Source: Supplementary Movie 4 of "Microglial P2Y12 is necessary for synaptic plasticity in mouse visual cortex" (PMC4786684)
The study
The authors image microglia, the resident immune cells of the brain, in adolescent mice. They ask whether these cells take part in the plasticity that follows closure of one eye, and test the role of P2Y12, a receptor for ADP, with drugs and knockout mice.

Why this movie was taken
It is the saline-injected control for laser-ablation tests of P2Y12-blocking drugs. A CX3CR1-GFP/+ mouse, with GFP-labelled microglia (green), is anaesthetised and its cortex imaged in vivo by two-photon microscopy. Blood vessels are filled with tetramethylrhodamine dextran (red), to check that the laser does not damage them. The injury is made by a point scan at 780 nm for 3-4 s. Single panel, 12 frames, probably z-projections, one every 5 min for about 1 h. No clock or scale bar is printed, and the delay between ablation and first frame is not stated.

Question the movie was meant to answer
Without drug treatment, what do microglia and their processes do, if anything, around a small laser injury, and over what time?

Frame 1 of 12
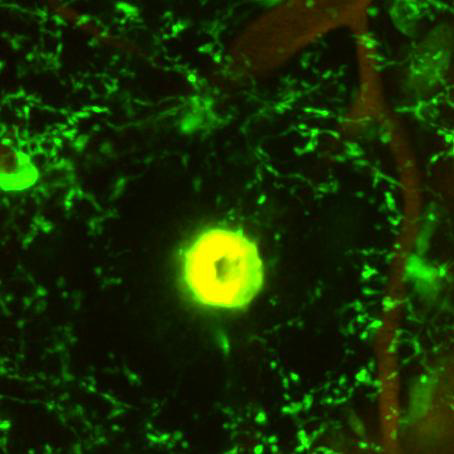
Microglia tile the cortex as resident sentinels. Each has a small soma and fine branches that, in other in vivo work, extend and retract continually, sampling the tissue around neurons and vessels. Damaged cells release ATP, which ectoenzymes convert to ADP. ADP acting on P2Y12, a Gi-coupled receptor, is known to steer these branches toward injury. With saline and no blocker, this animal should show that response with the pathway intact.

The laser has already struck: the lesion is a compact, dark-cored ring bright in both channels, most likely autofluorescence from burned tissue rather than microglial GFP or leaked dextran. The nearby vessel and its branch still hold their dextran with no obvious plume, so there is no sign of bleeding, and the injury seems confined to the parenchyma.

CX3CR1-GFP-labelled microglia surround the site, with somata at a distance. One GFP-positive body lies against the vessel and could instead be a perivascular macrophage, most of which also express CX3CR1 (PMC9712536). Branches form a dense mesh outside a zone reaching roughly two lesion widths from the wound's centre on most sides, which holds only scattered fragments and thin processes. Without a frame from before the ablation, it is unclear whether the laser cleared these branches or they were sparse already. Some branch ends bordering this zone look swollen, perhaps the first sign of a response. The microglia have not yet enclosed the wound, and one frame cannot show which way their processes are moving.

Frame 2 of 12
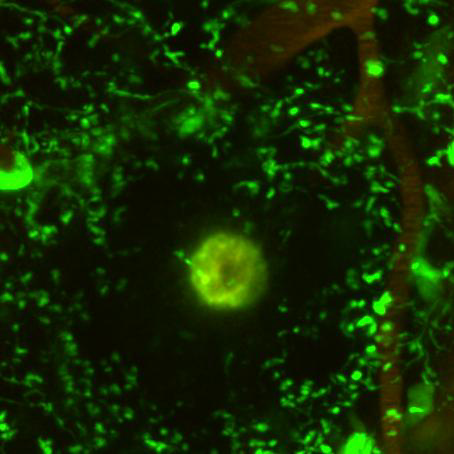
Microglia appear to be switching from broad surveillance to a directed response. Around the lesion, many fine branches now end in thickened, bulb-like tips, most clearly above it and on the side toward the vessel, which strengthens the earlier hint of swelling. A large bulb has also appeared over the upper vessel, near its branch point. In other studies ATP makes microglial processes extend with such bulbous end tips via P2Y12 (PMC7769883), probably by biasing actin assembly toward the source. Some of the beaded look could come from a small focal shift, which may also explain the soma newly visible beside the lower vessel; migration within 5 min is unlikely.

The front has not advanced: on the vessel side it lies, if anything, slightly farther out, and the inner zone is still nearly empty. A thin, beaded strand meets the wound's upper-left rim, but it could be a damaged remnant as easily as an arriving process. Somata already in view stay put, so the response so far lies in the branches. The lesion's glow has dimmed sharply, consistent with fading autofluorescence or a focal change rather than repair. The vessel still holds dextran, although its lower segment is somewhat dimmer.

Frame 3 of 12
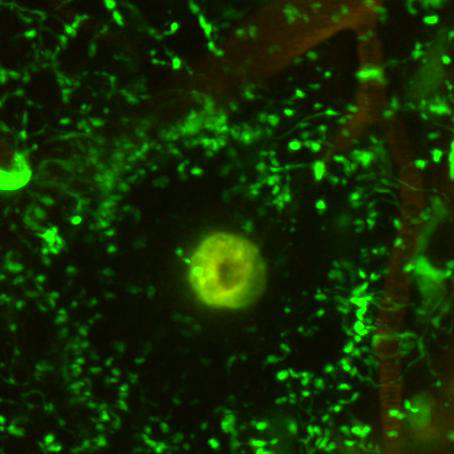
Microglia are now polarising their branches toward the injury. The cell at the far left keeps its soma in place, but fine, roughly parallel processes now fan from it toward the lesion, ending in a denser band of tips, while the mesh close to its soma thins. Similar fine strands lie across or beside the vessel. One process there can be followed: the large bulb seen over the upper vessel has become a thick ending stretched across it, its tip displaced toward the wound side by about a tenth of the lesion's width. This shows a cell beyond the vessel extending a process rather than moving its body.

Bulbous tips have gathered above the wound and on its vessel side, where the leading clusters sit somewhat closer to it than before. This supports directed extension, probably guided by an ADP gradient through P2Y12, though most single tips cannot be matched over 5 min.

The advance is uneven. The inner zone remains largely empty, and the lower and left borders show little net progress. The bright soma-like body at the lower border, near the vessel, has disappeared, which favours a focal shift over migration. The lesion keeps its size. The lower vessel has dimmed again while the larger vessel has not, and no dextran plume appears, so a focal shift is likelier than leakage.

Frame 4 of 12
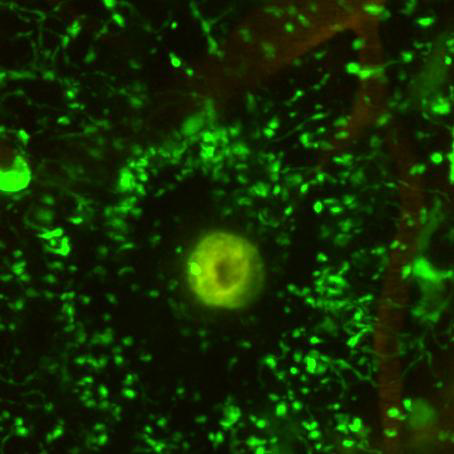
Microglia are now converging on the injury with their processes, and the advance is clear on several sides. The band of tips fed by the far-left cell and the cluster above the wound have moved inward by roughly a quarter to a third of the lesion's width, the vessel-side cluster by slightly more. Behind the left band, the tissue has become sparser in GFP, so these cells are probably redeploying existing branches as well as adding new membrane. The thick process over the upper vessel has pushed its tip past the vessel's edge, trailing a shaft back to the far side.

Somata hold position: the far-left cell and the body beside the vessel stay put, and a blurred, soma-like body above the wound remains as tips gather on its wound-facing side. Such coordinated movement from different directions fits a diffusible cue, probably ADP sensed through P2Y12, better than a focal shift.

The lower-left border is fainter and farther out, though it has begun to edge inward, and a mostly empty zone persists. A bright spot on the lesion's left rim is now more compact, possibly an early contact, but the beaded strand beside it has dwindled to a single bead, which makes debris at least as likely. The lesion is not expanding.

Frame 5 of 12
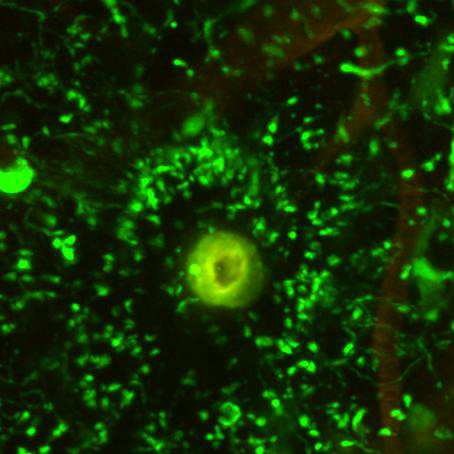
Microglia continue to close in on the wound with their processes, at a steady pace or slightly slower than in the previous interval. The vessel-side cluster has moved inward by about a quarter of the lesion's width, leaving sparser tissue between it and the vessel, which again suggests that cells are shifting existing branches forward as well as extending them. Above and to the upper left, tips have merged into a nearly continuous arc, probably built by several cells following the same ADP gradient through P2Y12.

A few pioneer tips run ahead of this front: some now lie close to the upper-right rim, and short processes at the lower-left rim seem to touch it. The main lower-left border moves inward too but still lies farther out, perhaps because fewer cells lie within reach.

Somata remain anchored. The bright spot on the left rim has neither moved nor grown much, so debris remains as plausible as contact. The lesion keeps its size, with no dextran plume.

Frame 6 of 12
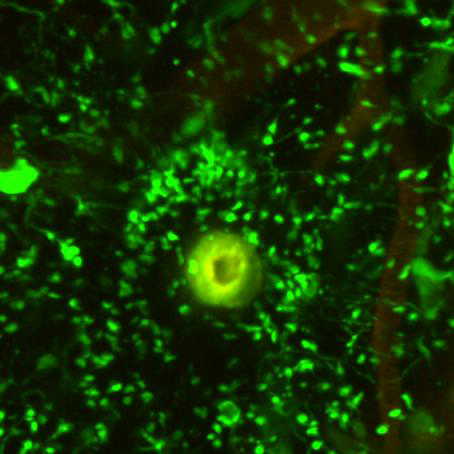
Microglia are now bringing process tips up to the wound itself, although only about a fifth of its rim has endings beside it. Bulbous tips have broken away from the dense arc above and lie in a loose row just outside the upper rim, while one on the upper-right rim appears to touch it. The vessel-side cluster has also advanced, and a new group of elongated tips points toward the wound from the lower right.

The lower-left front is catching up, with scattered tips entering tissue that was nearly empty and covering ground about as fast as the other fronts did. Its lateness therefore reflects a later start or longer path rather than slower processes; these frames cannot separate a longer reach from a later-arriving ADP signal. The zone directly below remains the main gap.

The bulk of the upper arc stays behind its leaders, so processes probably advance at different speeds rather than as one sheet. Somata remain anchored, and a bright clump of endings on a shaft from the far-left cell has moved gradually toward the wound over the past 15 min, consistent with process extension rather than cell migration. The lesion has not grown. The lower vessel is dimmer than at the start while the larger vessel keeps its dextran, and no plume surrounds either.

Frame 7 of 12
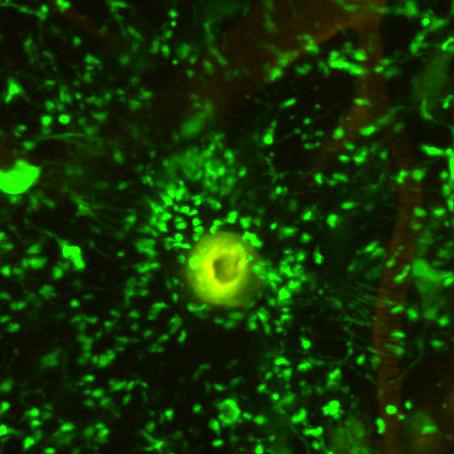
Microglia have moved from approaching the wound to making contact around much of its edge: endings now border nearly two thirds of the rim, up from about a fifth. Tips crowd the upper-left rim, line the top and overlap the right rim where the vessel-side cluster has arrived. Overlap in a projection cannot prove touch. One elongated ending lies curved along the lower-left rim, which could be a tip beginning to spread or one simply passing beside the wound.

The bulk of the upper-left arc has now followed its leaders, leaving dimmer, more diffuse GFP behind. Fine parallel shafts trail from the vessel side toward the advancing cluster, strong support for long processes extending from anchored cells; the far-left soma and the body beside the vessel have not moved.

The lower-left side is catching up, with elongated tips oriented toward the wound, and dim tips have entered the gap just below it. Beyond that gap the tissue is empty, yet endings have been building up one to two lesion widths farther down without crossing it, so lack of processes alone does not explain the gap.

A second gathering has begun in the angle of the upper vessel's branch point, around the process that earlier crossed the vessel. Continued inward growth suggests the attractant, probably ADP, still acts. The lesion keeps its size.

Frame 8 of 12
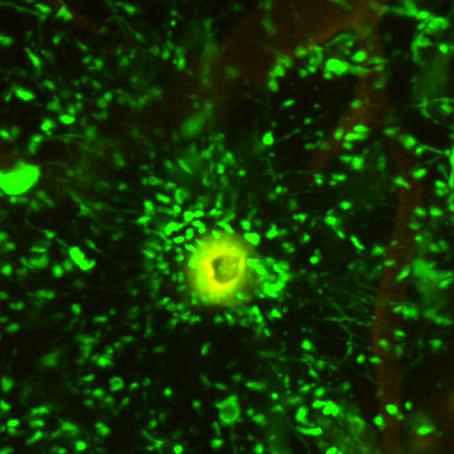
Microglia are now consolidating their contact, packing process endings against the wound rather than just reaching it; more than three quarters of the rim is now bordered by endings. On the vessel side, separate bulbous tips have condensed into a thick, curved mass abutting the right rim, with fine shafts still trailing back toward the vessel. The tips probably flatten and overlap as they crowd, though a projection cannot show whether neighbouring cells' membranes adhere.

Processes from the upper left have drawn closer, some now overlapping the rim. The lower-left side has largely caught up: its elongated tips have given way to a loose band of small endings near the wound, leaving sparser tissue behind.

Directly below this band, the tissue is still almost empty, as it has been since the first frame, so it has not been drained by convergence. Endings farther down keep gathering on its far side but do not cross.

Not every process reaches the wound. The gathering at the upper vessel's branch point is still growing, probably fed from beyond the vessel, and could mark a local cue there or processes held up on their way. The far-left soma and the body beside the vessel stay anchored. The lesion has not expanded, and no dextran plume appears.

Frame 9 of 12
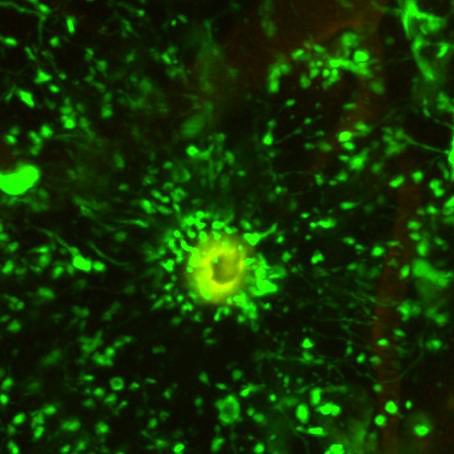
Microglia are tightening their process endings into a collar pressed against the wound, now bordering about nine tenths of the rim. On the vessel side, the curved mass has filled its gaps and shifted inward by only about a tenth of the lesion's width, less than in the fastest intervals, as expected if tips slow on meeting the damaged surface. The lower-right endings have thickened into a second cluster joined to the rim.

At the upper left, a hooked process now runs into the rim and several tips overlap it, stronger evidence for contact than before. The bulb at the upper-right rim has become a wedge with a shaft trailing outward, as expected of a process ending pulled taut or flattening on arrival.

The lower-left and lower-right endings have also drawn in, widening the empty tissue on either side of the gap below; convergence probably leaves this nearby parenchyma less surveyed for now. GFP-like signal at the core's upper edge could be a tip above or inside the lesion; the projection cannot tell.

Away from the wound, GFP at the upper vessel's branch point has continued to build, so microglia there are accumulating endings that have not joined the collar. The far-left soma stays anchored, and the lesion is not expanding.

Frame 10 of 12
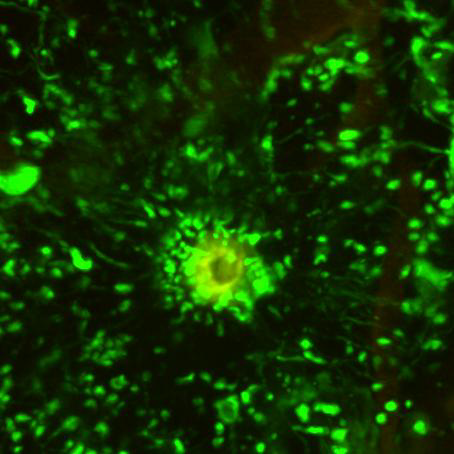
Microglia are now moving from encirclement to covering the wound's edge, as their endings widen over the left and lower rims. GFP there is broader and overlaps the lesion's own glow, and the lower-right endings have merged along the rim into a hooked mass. The membrane is probably flattening over damaged tissue, although tips stacked above it would look similar in projection.

Where processes arrived earlier, the advance has nearly stopped: the vessel-side mass has crept in only slightly and the upper-right wedge holds its position, its trailing shaft now thin and beaded. Contact and crowding probably limit further movement, though a weakening ADP gradient could also contribute.

Recruitment continues behind them, with separate tips lining up outside the vessel-side mass and a crowded second tier at the left. The tissue below remains sparse. The far-left soma stays anchored, and the lesion's extent is stable. The GFP-like spot at the core's upper edge has not persisted in the same form, so it was weak evidence for a tip entering the core.

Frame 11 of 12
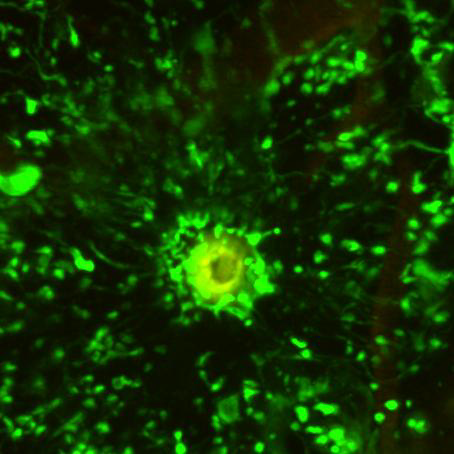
Microglia have largely finished advancing and are now packing the endings already at the wound into a tighter cover, with GFP now bordering the rim on every side. On the left, membrane over the rim has become smoother and more continuous, while the tier of separate tips outside it persists at much the same density, so the cover is probably widening without yet absorbing that tier. Along the lower rim, endings have lengthened into a band that closes the last gaps. The vessel-side mass has hardly moved, and most of the tips lined up just outside it are no longer distinct. They may have joined it or left the imaged depth, and fewer are following, so recruitment to the collar looks to be slowing.

The upper-right wedge keeps its place, but its beaded shaft now reads as a short stalk ending in a round bulb, perhaps an ending thinning as it rearranges.

Farther out, the response has not stopped: endings beside the upper vessel's branch point have brightened again without moving much closer to the wound, and a branch from the cell beyond the vessel persists. In comparable laser injuries, process movement far from the wound also continues after convergence near it has levelled off (PMC7769883). The far-left soma stays anchored, the tissue directly below remains empty, and the lesion is not expanding.

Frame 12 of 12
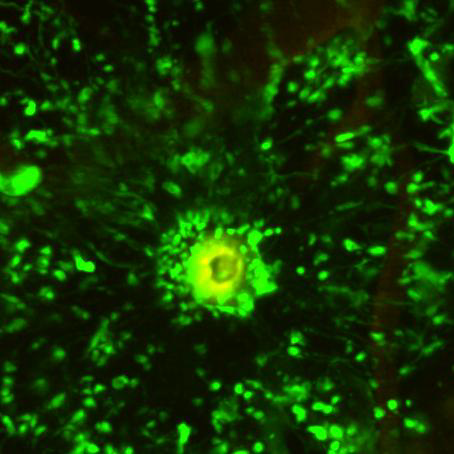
Microglia now hold the wound inside a collar of process endings that surrounds it on every side, and the response close to the wound is nearing a plateau. The vessel-side endings have condensed into a more continuous mass and the lower-right ones into a rounded lobe, with little further inward movement. At the left and upper left, many small tips remain distinct outside the cover. Fine shafts still radiate from the collar toward the vessel and the upper left, as expected if distant cells keep their endings there.

Beyond the vessel, a cell's wound-facing branch has dimmed midway while others have changed shape, probably local surveillance or a shift in depth. The endings at the upper vessel's branch point have stayed in place, many now elongated. The far-left soma has stayed anchored and the tissue directly below remains empty. The lesion has not spread and no dextran plume has formed; one vessel segment has dimmed progressively while the larger vessel has not, so a gradual focal shift is likelier than leakage.

Over 55 min, then, untreated microglia send processes rather than cell bodies, making broad contact about 30 min after the first frame. P2Y12 dependence needs the drug and knockout comparisons.

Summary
Microglia survey the cortex with fine processes and redirect them when cells are damaged. ATP from injured cells, converted to ADP and sensed by P2Y12, is the known steering cue, but this movie does not show these molecules. At 0 min (frame 1, unknown delay after ablation), a nearly empty zone separates the microglial mesh from the lesion. By 5-10 min, many branches end in bulbs and begin to point inward. By 15 min the front is clearly advancing from several sides, by up to about a third of the lesion's width per 5 min. Endings border about a fifth of the rim at 25 min, two thirds at 30 min, nine tenths at 40 min and all of it from 50 min. The lower-left side arrives late, but at a similar pace. Net advance slows from 40 min. The far-left soma stays anchored, and the GFP-positive body beside the vessel holds position while dimming. The lesion does not spread. One vessel segment loses dextran signal steadily from the start while the larger vessel keeps it and no plume forms, so a focal shift is the likeliest cause.

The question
Without drug, microglia converge on a small laser injury with their processes, while traceable cell bodies stay in place. The movie answers this clearly for the overall response: the empty zone in frame 1, the advancing front in frame 4, broad contact in frame 7, and the collar in frames 9-12. A process followed across the upper vessel (frames 2-8) and radiating shafts (frames 7-12) show extension from distant cells. The 20-30 min reported elsewhere for nearby processes to converge on such injuries (PMC7769883) fits. Timing is only partly answered, because the ablation delay is missing and the plateau is followed for only about 15 min. Projections cannot prove membrane contact, and one animal cannot establish typical speed. In the study's knockout movie hardly any collar forms, as P2Y12 dependence predicts, but in its clopidogrel movie one does, so single movies cannot settle the drug question.

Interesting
1. Some endings away from the wound are ring-shaped. One below the lesion begins as a compact body in frame 3, opens into a cup and then a closed ring (frames 5-10), and fills in by frame 11; it is about a third of the lesion's width. A smaller one to the lower left persists in frames 8-12. They could be phagocytic cups, processes wrapped around a cell body, or large vacuoles. The rings' persistence argues against chance overlap; their identity is low confidence. Fast z-stacks with a membrane-impermeant fluid dye, neuronal label or lysosomal marker would test this.

2. GFP beside the upper vessel's branch point rises about sixfold, mostly from frame 6, around a process that crossed the vessel, and stays apart from the collar. It could mark a second attractant source, such as a stressed vessel wall, or a waypoint for processes from beyond it. The gathering is clear, its cause uncertain. An ATP sensor and unablated controls would help.

3. The tissue directly below the lesion is almost empty throughout, while endings build up on its far side, nearly two lesion widths from the wound's centre, and stall there until the end. A shortage of processes is therefore not the whole explanation; a barrier, a weaker gradient or passage at another depth could be. Moderate confidence, because deeper processes may be missed. Sparse multicolour labelling, deeper stacks and several hours of imaging could show which cells contribute and whether the gap fills.

